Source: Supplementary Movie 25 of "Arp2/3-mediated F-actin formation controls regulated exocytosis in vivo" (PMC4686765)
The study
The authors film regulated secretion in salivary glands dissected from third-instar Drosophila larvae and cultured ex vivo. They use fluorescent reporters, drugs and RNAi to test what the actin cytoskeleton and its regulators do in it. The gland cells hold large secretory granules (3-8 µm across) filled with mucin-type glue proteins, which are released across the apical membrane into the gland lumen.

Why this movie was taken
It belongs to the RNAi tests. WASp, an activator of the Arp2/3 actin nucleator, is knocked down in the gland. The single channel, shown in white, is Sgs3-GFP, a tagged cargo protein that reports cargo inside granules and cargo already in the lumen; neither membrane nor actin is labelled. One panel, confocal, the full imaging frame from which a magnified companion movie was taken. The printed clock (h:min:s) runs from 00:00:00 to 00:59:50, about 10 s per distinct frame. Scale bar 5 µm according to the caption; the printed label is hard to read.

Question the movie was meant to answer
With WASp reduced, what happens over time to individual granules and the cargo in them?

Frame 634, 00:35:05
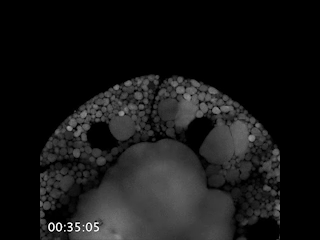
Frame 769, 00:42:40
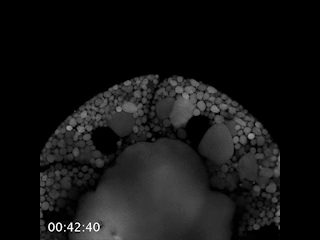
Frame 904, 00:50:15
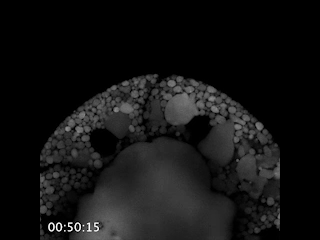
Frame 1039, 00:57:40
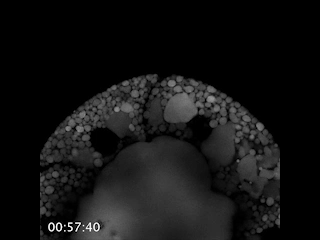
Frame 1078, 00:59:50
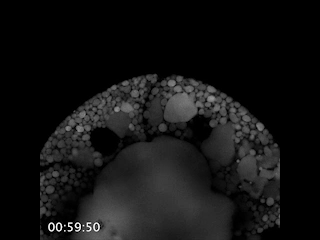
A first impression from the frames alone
Sudden brightening and merging happen deep in the cell, many granule widths from the visible apical surface. The network that lights up at 39:40 and the granules that flare at 44:25 and about 45:50 lie close together near a cell border and toward the basal side. Loss of acid quenching is expected when a granule opens to neutral fluid, yet no lumen is visible beside them. They may connect to an already fused compartment by granule-to-granule fusion, open onto an apical surface above or below the plane, or fuse with lateral membrane. The last would mean that WASp loss also affects where fusion occurs. Burst or damaged granules are another possibility.

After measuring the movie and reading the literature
Merged glue granules light up deep in cells
In one filmed gland with reduced WASp, 3 of 27 detected granule brightenings happened far from the lumen visible in the image, one of them in granules that had already joined together; whether they opened out of plane, into another opened granule, sideways, or because the cell was damaged cannot be told.

How these granules opened is untested: the movie has one channel and one plane, and no membrane or dye label. What follows is one gland.

Glue granules normally open one at a time onto the apical membrane. The source paper uses the change in Sgs3-GFP intensity as its sign of apical fusion. The question is whether, with WASp reduced, granules also light up where no lumen is seen.

They do, in 3 of 27 detected brightenings. Of the 27 candidates, 21 lie within 7 pixels of the lumen edge, three at 11-18, and these three at 28 to 53. At about 39:40 a connected region of 419 pixels brightens within one or two kept frames. A granule at about 44:25 goes from 66 to 127 in one kept frame, and another at the cut edge rises near 45:50. Reference tissue does not change. All sit at mid-depth rather than at the base.

The first reader's order needs correcting in one event. The network's granules join over several minutes while dim, and only then light up. The second event is ambiguous and the third cannot be judged. The peak is two-fold in all three, within the range of eight lumen-side events. The simplest reading is that granules fused with one another, and the shared compartment then opened to neutral fluid out of the plane or through an opened neighbour. Latrunculin A glands also brighten far from the lumen, and two of four events viewed clearly abut a large compartment. Against this, a dark boundary separates the network from the nearest dim compartment, the network's left part lags, and I found no clear case in the Arp3 or Arp2 RNAi movies.

Damage is a serious rival. Dark gaps in this area start to shrink before the flash and fall from 0.20 to 0.03 of pixels, and angular shapes persist to the end. Signal in the gaps below rises slowly afterwards, though not at onset, and none appears in the bath area measured. Swelling that squeezes out cytosol would look similar. Lateral fusion is possible but has no positive evidence.

The paper does not report these events in what I read. It states that WASp RNAi showed no compound fusion, and its cargo figures of this gland stop at 375 s. The joining seen here sits uneasily with that, but it is one clear network in one gland. Compound exocytosis is known in this gland after actin drugs and after loss of some BAR-domain proteins. I score it as a new case of a known kind.

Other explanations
1. Local damage or rupture in one deteriorating cell, about 33%.
For: the dark inter-granule fraction in this region falls from 0.20 (frame 681) to 0.15 before the flash (709), 0.10 (723) and 0.03 (841 onward). In the box below the network the 5th percentile rises from 0 to 13 and the mean from 17 to 32 by frame 835, so grey signal does fill former gaps. Angular compartments and a slit persist from about frame 780 to 1077. All 3 events cluster in one area.
Against: the bath corner measured stays at 0, that gap box does not jump at onset (mean 17.0 to 17.5 over frames 713-719), and compartments keep sharp outlines. Swelling that squeezes out cytosol could also explain the loss of gaps. Comparison regions do not share the fall: same cell upper part 0.19 to 0.13, left cell 0.33 to 0.29, neighbour below varies between 0.18 and 0.39.

2. Fusion with the lateral membrane, about 12%.
For: near a cell border, far from the visible lumen.
Against: 0 of 3 events show cargo moving along the border; no membrane marker, so untested.

3. Focus, drift, bleaching or saturation, about 3%: stable reference tissue, motion rejected.

4. Brighter material entering the plane from above or below, about 7%: the pre-existing network shape lights largely in place, but out-of-plane flow cannot be measured.

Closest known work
Nearest, opened by keyword passages: PMC10501449. Knockdown of SNX1, SNX6, CenB1A or Syndapin gives compound exocytosis in the same gland, vesicles fusing one after another to a vesicle already open at the apical surface; rarely observed in wild type. Left as new here: one network that joins while dim and lights up far from the visible lumen, in one WASp RNAi gland.
PMC4686765 (source, opened by passages and figures): compound fusion after actin drugs, same gland and reporter; denies it for WASp RNAi.
PMC11588341 (opened, passages): homotypic granule fusion in maturation, giant granules on Sec15 overexpression. No late brightening far from the lumen in the passages read.
PMC7847263 (opened, passages): retromer loss sends glue cargo to enlarged endosomes. No abrupt brightening in the passages read.
PMC10038153 (opened, passages): Swip-1 and the actin coat. No lateral-membrane fusion in the passages read.
PMC9813115 (not opened, abstract opening only): granules grow by homotypic fusion and acidify.

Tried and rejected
1. The network lit and merged in one step: rejected, it is joined before the flash.
2. An in-plane link from the lumen through the dim row into the network: not established, a dark boundary persists.
3. Half-decay times to separate deep (7, 33, 87 s) from lumen-side events (13-266 s): uninformative, fixed ROIs on moving, swelling compartments.
4. Area of the second granule from frame 809: segmentation leaked into neighbours (above 1000 px), discarded.
5. Lumen distances in Arp2 RNAi, Arp3 RNAi and late latrunculin A frames: unreliable where the mask took in large compartments.
6. A claim that the network lit evenly: dropped, its left part lagged.

